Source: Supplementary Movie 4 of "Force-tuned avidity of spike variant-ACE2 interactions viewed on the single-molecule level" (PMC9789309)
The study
The authors use high-speed atomic force microscopy (AFM), single-molecule force spectroscopy and simulations to study the Spike trimer, its three receptor-binding domains (RBDs) and its binding to ACE2.

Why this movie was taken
It belongs to the basic description of Spike without ACE2. The sample is purified, soluble, prefusion-stabilised Spike ectodomain of the Wuhan-Hu-1 reference strain, on mica in buffer. The text cites Movies 3-5 for the "downwards" orientation, with the stalk perpendicular to the surface and not visible; one figure legend numbers the movies differently, so the orientation is slightly unsure. There is no fluorescence; in AFM images brighter normally means higher. Left: the AFM image. Right: the same image with coloured tracking marks and lines. The authors manually tracked the three RBDs and the central domain; green, blue and red are probably the RBDs and cyan the centre, but no colour key is given for this movie. 154 ms per frame; printed clock 0 to 35.728 s. Scale bar 20 nm.

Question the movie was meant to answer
Do the parts of a single Spike trimer change position over time, and if so how far and in what pattern?

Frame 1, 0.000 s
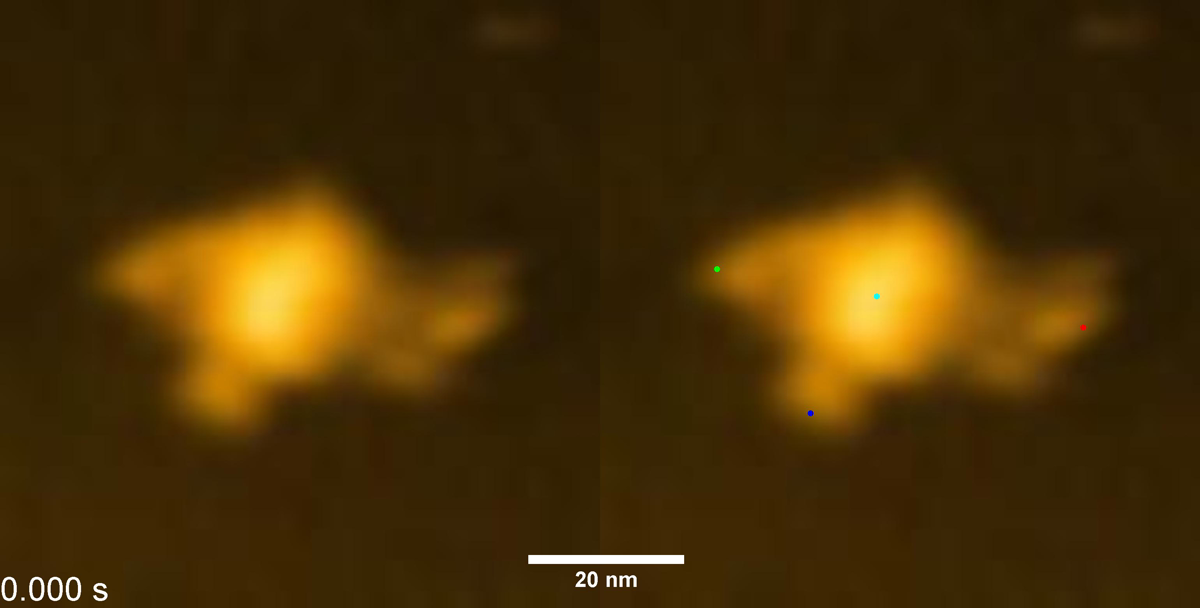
The object is a single Spike trimer, the glycoprotein SARS-CoV-2 uses to enter cells. Each of its three protomers has an S1 part carrying a receptor-binding domain (RBD) on flexible hinges, and an S2 part that holds the fusion machinery around the central axis. In structural work, RBDs switch between "down", which hides much of the ACE2-binding surface, and "up", which exposes it. This ectodomain is locked in the prefusion form and no ACE2 is present, so any movement here should be thermal flexing, with possible influence from mica and the scanning tip.

The trimer starts out open and uneven. A tall central domain carries three lower lobes, tracked probably as the RBDs, about 17, 21 and 27 nm from the centre mark. Their angles are far from an even 120°, so the arms are not held in threefold symmetry. These distances exceed what a compact prefusion head would give, so adsorption has probably splayed the protein, and tip broadening adds to its outline. The farthest lobe is low and frayed, joined to the core by a faint bridge, perhaps because it is loosely held or moves during the scan. One frame cannot show motion; the test is whether the lobes shift relative to the centre.

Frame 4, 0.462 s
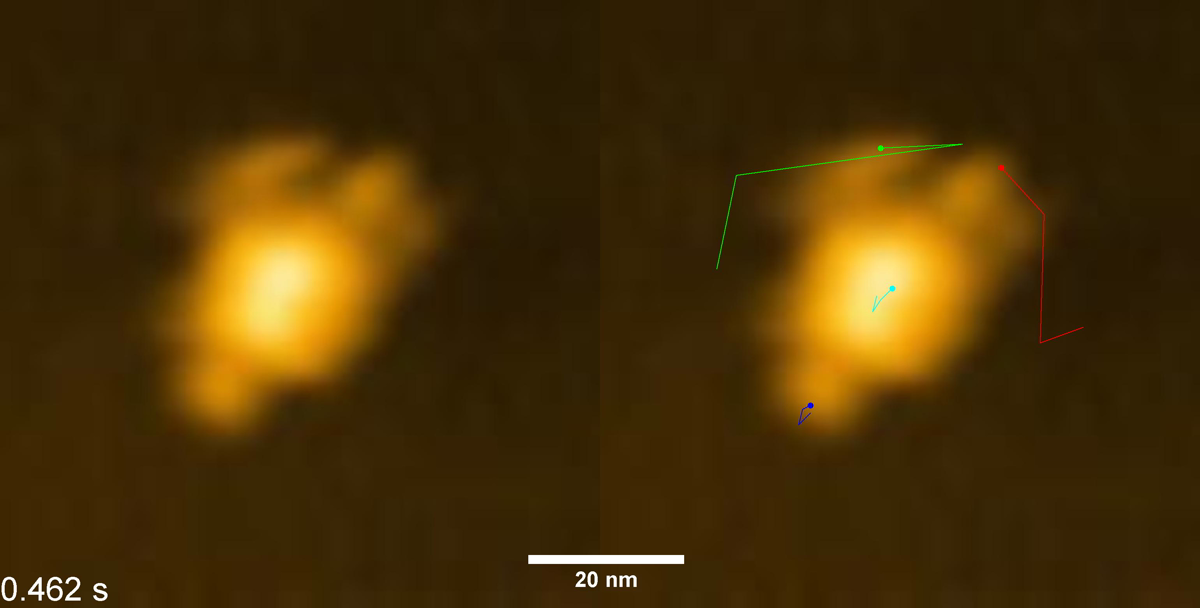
Two of the three probable RBD arms swing around the Spike core within half a second, while the third stays put, so the arms move independently. The lobe that began on one flank turns about 75° around the centre. The frayed one opposite turns about 55° the other way, narrowing the angle between them from roughly 180° to under 50°. The central domain and the third lobe shift only 1–2 nm per frame, which rules out rotation or drift of the whole trimer.

The motion is jumpy, with single steps of up to about 29 nm. At 0.154 s the first arm breaks into streaks, probably because it moved while being scanned, so its path across that jump is uncertain. Such lateral sweeps exceed ordinary up/down RBD motion. Probably a larger S1 segment pivots on flexible linkers between weak mica contacts, perhaps nudged by the tip, while the third arm is better anchored. The second arm's mobility supports the earlier idea that it was loosely held.

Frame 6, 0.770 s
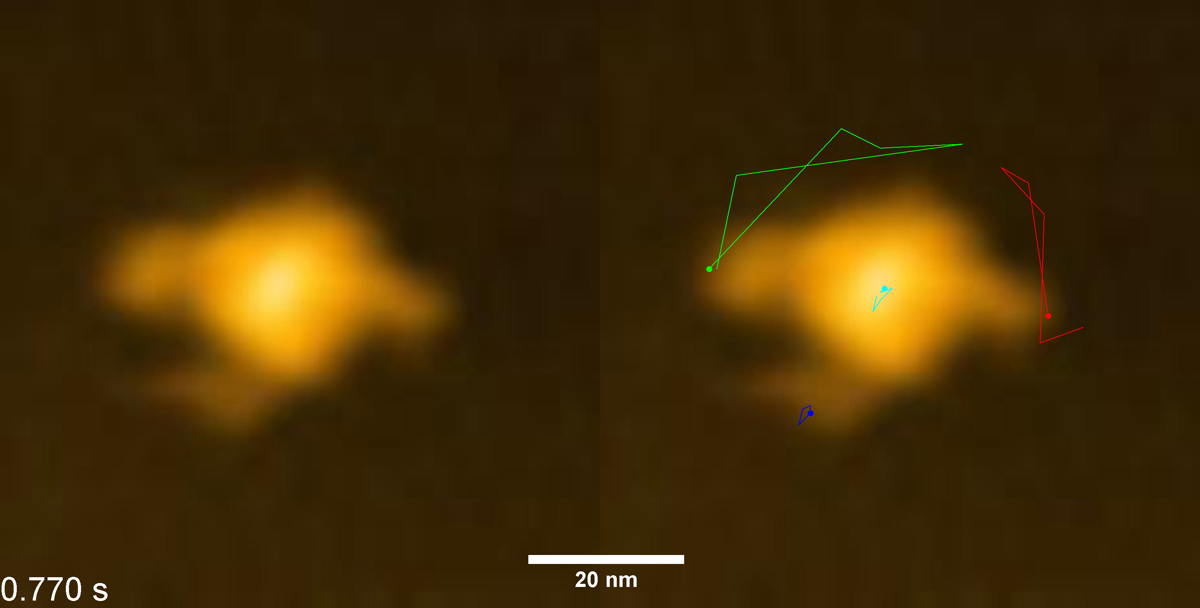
Both mobile arms swing back, so the Spike's flexing is reversible rather than a one-way collapse on the mica. They barely shift until 0.616 s, then jump within one frame, about 25 nm for the first arm and 17 nm for the second. These end within roughly 1 and 5 nm of their starting marks, again nearly opposite each other. They turn in opposite senses around a centre that moves about 1 nm, which again excludes rotation of the whole trimer.

At 0.616 s the first arm is streaky, and a thin extra streak appears on the flank it occupies next. Probably it switched position during the scan, though another S1 segment could make that streak. Returning to old sites suggests a few favoured resting places, probably set by hinge limits and weak mica contacts; tip nudging remains possible.

The third arm's mark stays put, but its lobe turns low and frayed at 0.770 s, so my "better anchored" reading needs softening: it is probably loosening or flexing too.

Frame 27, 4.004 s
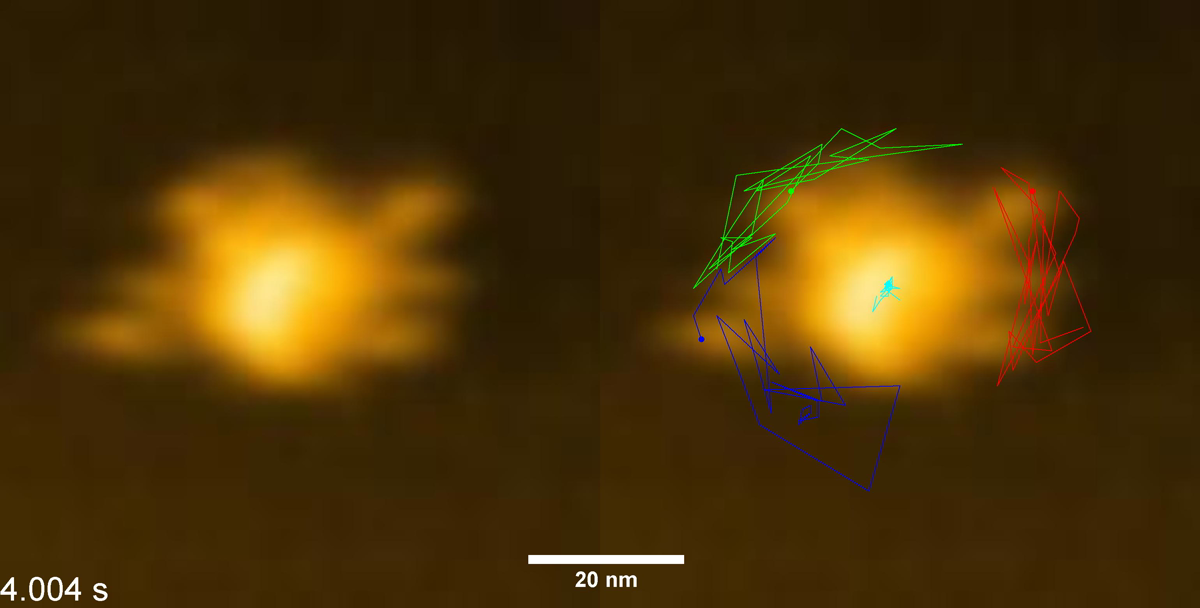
All three probable RBD arms of the Spike now flex repeatedly around a steady core. The third arm, still at first, has been freed: it hops through roughly 120° and ends about 17 nm from its earlier site, so calling it "better anchored" was wrong; it was only resting. The second arm shuttles within one sector about 28 nm long, often between its two ends, which supports favoured resting places. The first keeps to its own arc. The central mark wanders only a few nanometres, consistent with the arms pivoting on hinges while S2 and the hidden stalk probably hold the core.

At 1.232 s and 4.004 s more than three lobes surround the core. Probably an arm was caught at several positions within one scan, though N-terminal domains could contribute. Flexing may therefore outpace the 154 ms sampling. Near 3.4 s the third arm's track enters the first arm's territory, so their identities are uncertain there. Thermal motion is likely; tip nudging remains possible.

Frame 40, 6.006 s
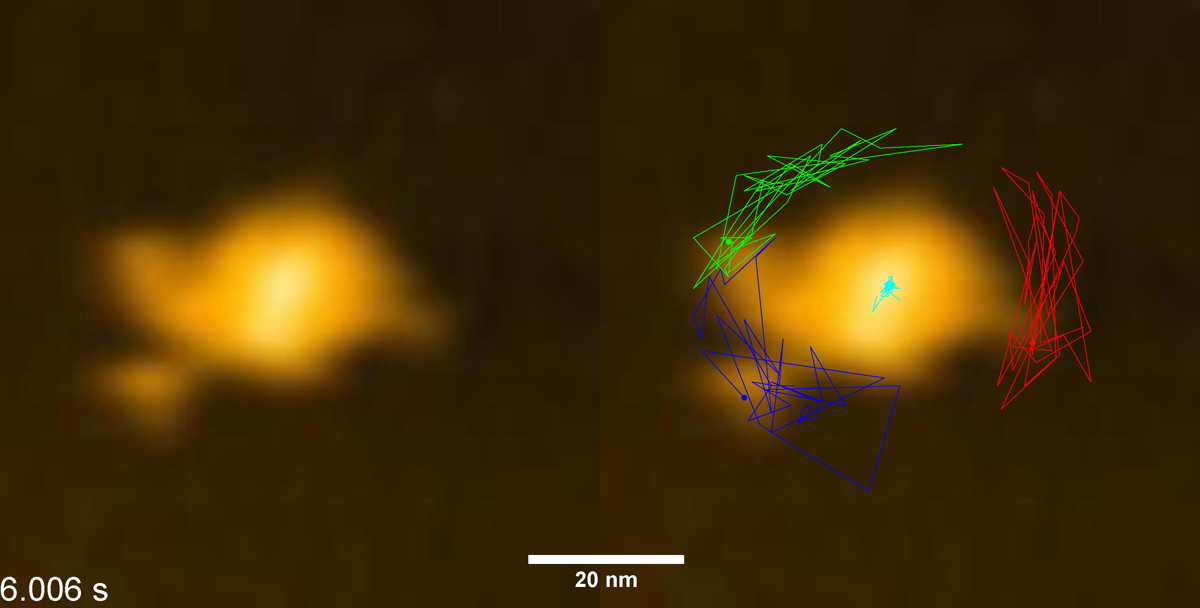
The Spike's arms keep flexing, but they mostly retrace ground already covered, so the motion is confined rather than a progressive unfolding. The second arm shows this best: its lobe alternates between two ends of its sector, about 20 nm apart, several times in these two seconds. This strengthens the case for two favoured resting places, probably set by hinge limits and weak mica contacts. The first arm slides back and forth along its old arc, while the centre stays within a nanometre or two.

The third arm adds radial motion, and does so twice. At 5.390 s its mark is about 15 nm from the centre and no distinct lobe is visible there; at 5.544 s the lobe stands out again at about 24 nm, with all three arms on separate flanks. At 5.698 s the mark is only about 11 nm out and the lobe is lost once more, before it re-extends by 5.852 s and stands apart at about 23 nm at 6.006 s. It probably folds against the core and re-extends between scans, but a scan that missed a fast-moving arm would look similar. At 5.698 s an untracked projection lies between the first and third arms, so their assignment there is uncertain. Tip nudging is still not excluded.

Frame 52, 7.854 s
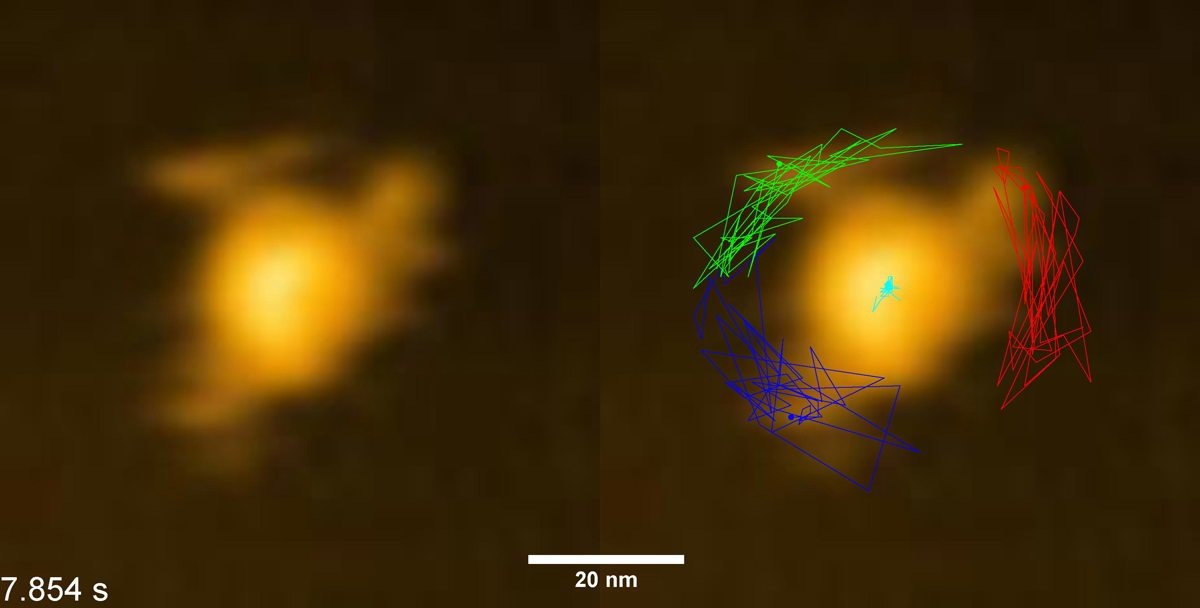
The Spike's second arm settles for about a second while the other two keep flexing, so mobility is not a fixed property of any one arm. It is at one end of its sector at 6.314 s, drops to the other end at 6.468 s and is back by 6.622 s. From then until 7.546 s it stays within about 15°, makes a short excursion at 7.700 s and returns by 7.854 s. This suggests that its resting place can hold it for roughly 0.9 s, probably through a weak mica or intramolecular contact.

The third arm does the opposite. It lies beside the first at 6.314 s, is about 100° away at 6.622 s, and is back in its usual area by 6.930 s. At 6.622 s the three arms are spread at roughly 100–130°, so near-threefold symmetry is reached but not kept.

By 7.238 s three lobes share the first and third arms' flank, and by 7.546 s that flank is a fringe of streaks, probably one arm recorded at several positions, though an N-terminal domain could contribute. The close approach at 6.314 s leaves these two arms' identities uncertain. The first arm then appears farther along its arc, streaked and apparently detached; its link is probably too low or mobile to image. The core remains steady.

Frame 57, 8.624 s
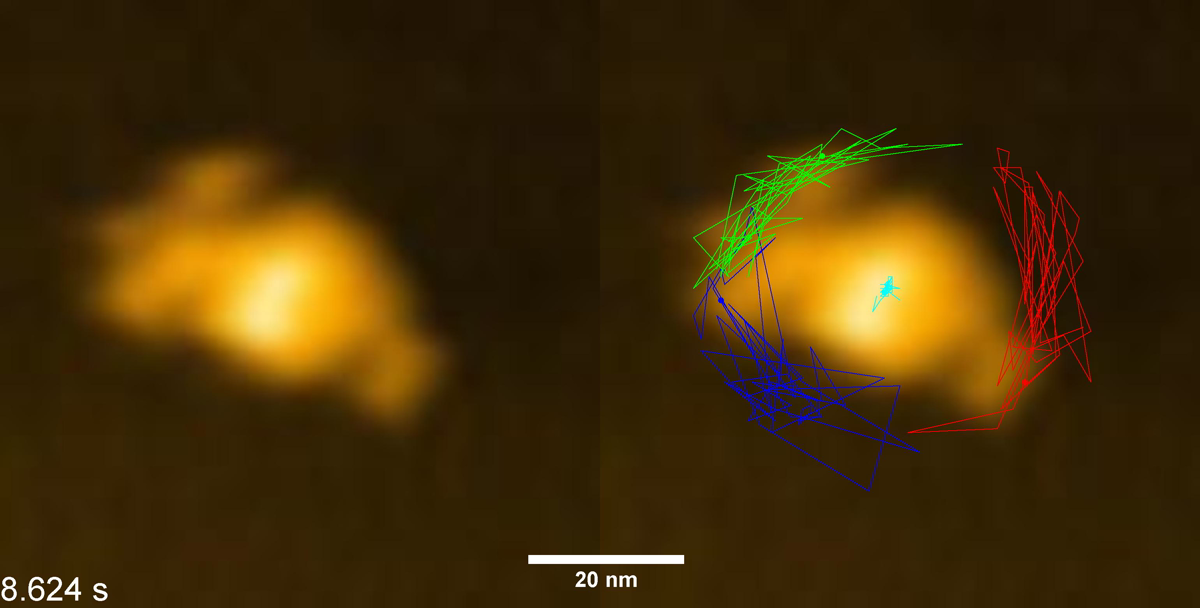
The Spike's second arm leaves its resting end and sweeps around the core, showing that this place was only a temporary hold. It passes the middle of its sector at 8.008 s and reaches the other end by 8.162 s, about 85–90° in two frames. At 8.316 s its mark lies roughly 30° further on, in the third arm's territory, before returning by 8.470 s. The two-ended sector I described earlier is therefore probably not a hard hinge limit, although the arms' identities are uncertain in that frame.

The third arm swings up beside the first, so at 8.316 s all three lobes crowd one side, leaving the opposite flank bare. Its mark then jumps back about 25 nm and returns again by 8.624 s. A streaked flank at 8.470 s suggests movement during the scan, but the first and third arms could have been swapped. The core stays in place, so this remains arm flexing, with tip nudging possible.

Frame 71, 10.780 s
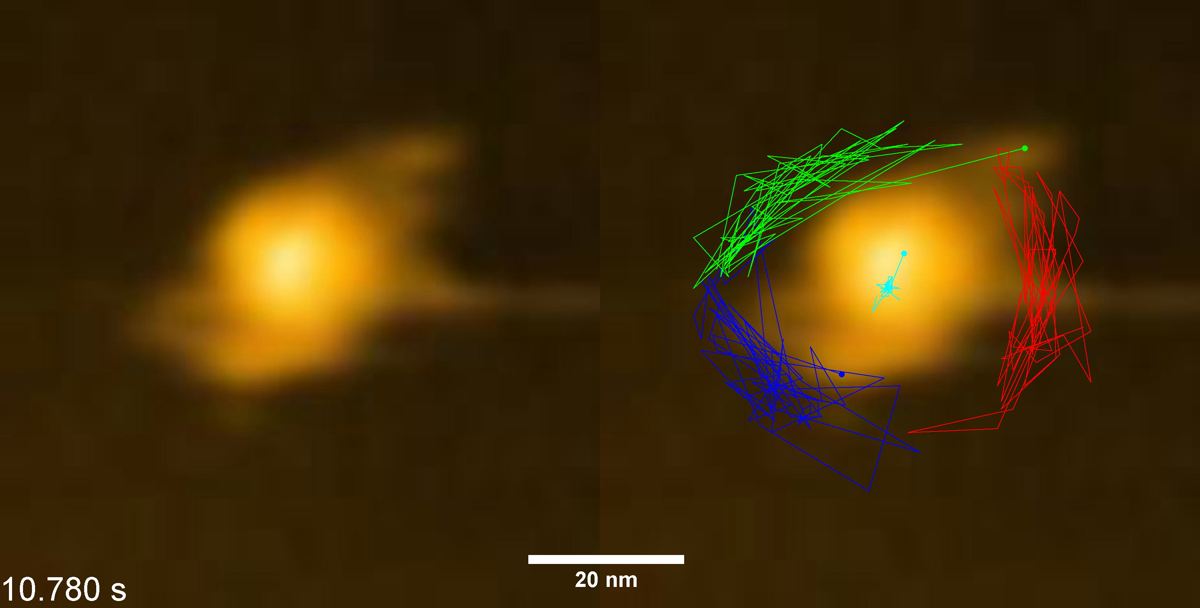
The Spike's core, steady until now, shifts about 5 nm in a single frame, between 10.626 and 10.780 s, and its elongated peak becomes rounder. The whole trimer has probably slipped or tilted on its mica contact, so at this step arm displacements partly reflect core movement. A disturbance comes first: at 10.626 s, with the core still in place, a thin streak along the scan direction runs from the second arm's flank to the scan edge, about 40 nm from the core and beyond the arms' usual reach, and it is still there at 10.780 s. That order makes a tip disturbance the likelier trigger, though a loosely held segment could contribute.

Before the shift, the arms flex around a fixed core. By 8.932 s the third arm is back in its usual area; at 9.394 s three lobes spread outward, the first apparently detached. At 9.702 s only one stands out clearly, so the others probably folded inward or moved too fast to image; by 10.472 s projections reappear on three sides. As the core shifts, the first arm's mark leaps about 26 nm into the second's territory, so the lobe there could belong to either arm.

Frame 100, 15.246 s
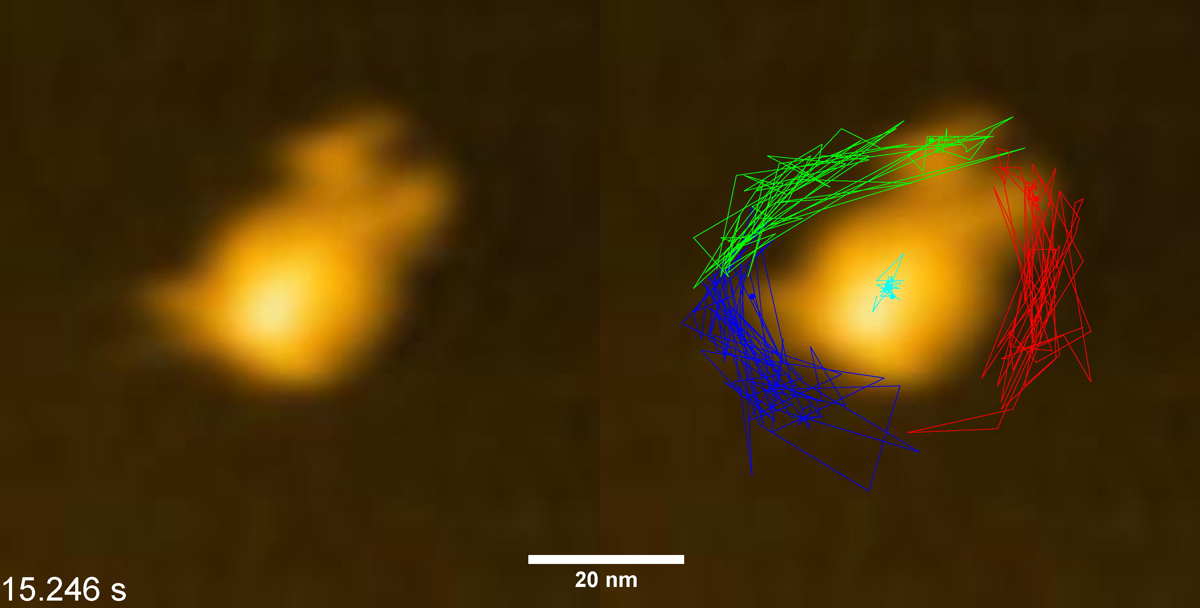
The Spike's core recovers from its displacement almost at once: its central mark is back beside its earlier cluster by 10.934 s, one frame later, and its peak is elongated again by 12.936 s. A brief tilt on a held stalk or mica contact, or a momentary tip disturbance of one scan, therefore fits better than the lasting slip I suggested.

Meanwhile, two arms settle side by side. The first has moved to the far end of its arc, and two separate lobes now stand about 40° apart at most moments from 12.320 to 15.246 s, merging only briefly, the longest shared rest so far. They may be stabilised by mica or by contact with each other, though which lobe is the first arm remains uncertain after the leap.

The third arm stays mobile opposite them, swinging between positions, and its mark reaches about 30 nm from the centre at 13.398 s, where its lobe looks detached. At 12.320 s two lobes share its side, probably one arm caught twice or an N-terminal domain. The trimer thus combines resting and moving arms, strongly asymmetrically.

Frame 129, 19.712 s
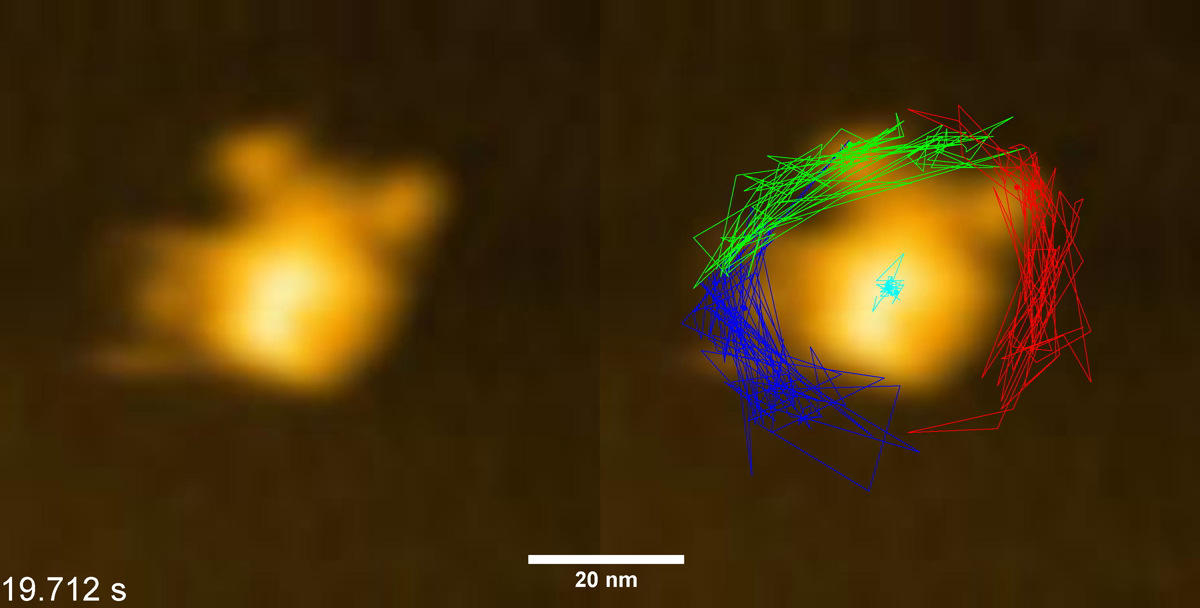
The Spike's paired arms break their shared rest, so whatever held them side by side was temporary and weak. Both lobes are still there at 16.016 and 16.786 s, partly merged at the latter. By 17.556 s the second arm's usual place is bare and streaks pile up on the first arm's flank, where the second arm's mark now sits about 50° away. The two probably moved during that scan, so their identities are uncertain. A thin lobe is back at the second arm's favoured end by 18.172 s. By 19.712 s the first arm has slid back along its arc, widening the gap between them from about 40° to 65°.

The third arm keeps swinging below and beside the core. It forms a compact lobe at 18.942 s but a streaked fringe at 19.712 s, consistent with alternating pauses and fast excursions. Its track now also crosses the first arm's arc, so a swap is possible.

The central mark stays in its cluster, so these are again arm movements around a held core, with tip nudging not excluded.

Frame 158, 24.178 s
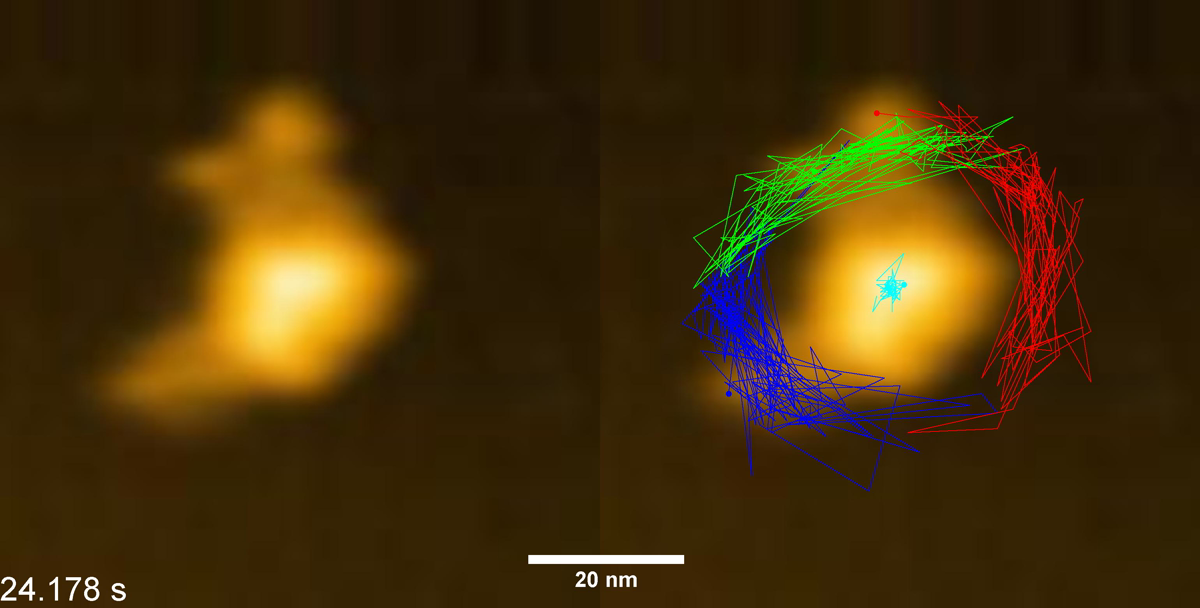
The Spike's second arm now shuttles between its favoured end and the first arm's side. At 20.482, 21.868 and 22.638 s it stands out as a separate lobe at that end. At 21.252 and 23.408 s the site is empty and material is stacked into a streaked column or broad shelf over the first arm's arc. By 24.178 s its mark sits about 50° past that end, 22 nm from the centre, with a small second projection, probably the first arm, some 35° away. The pair thus separates and crowds together repeatedly, consistent with weak arm-arm or mica contacts, though the two could be swapped whenever they merge.

The third arm makes the largest excursion. It is below the core at 20.482 s and back on its usual flank by 21.252 s, then its mark crosses under the core by about 75–90° at 22.022 s and again at 22.330–22.484 s, into ground the second arm used early in the movie; by 22.638 s it has returned. At 22.484 s the other two arms have lobes of their own and the usual flank is bare, so the lobe under the core is probably the third arm, but a swap is possible. Its shape varies from a thin streak to a broad lobe, so it is probably still moving during scans. The core mark shifts only about 3 nm, so arm flexing dominates.

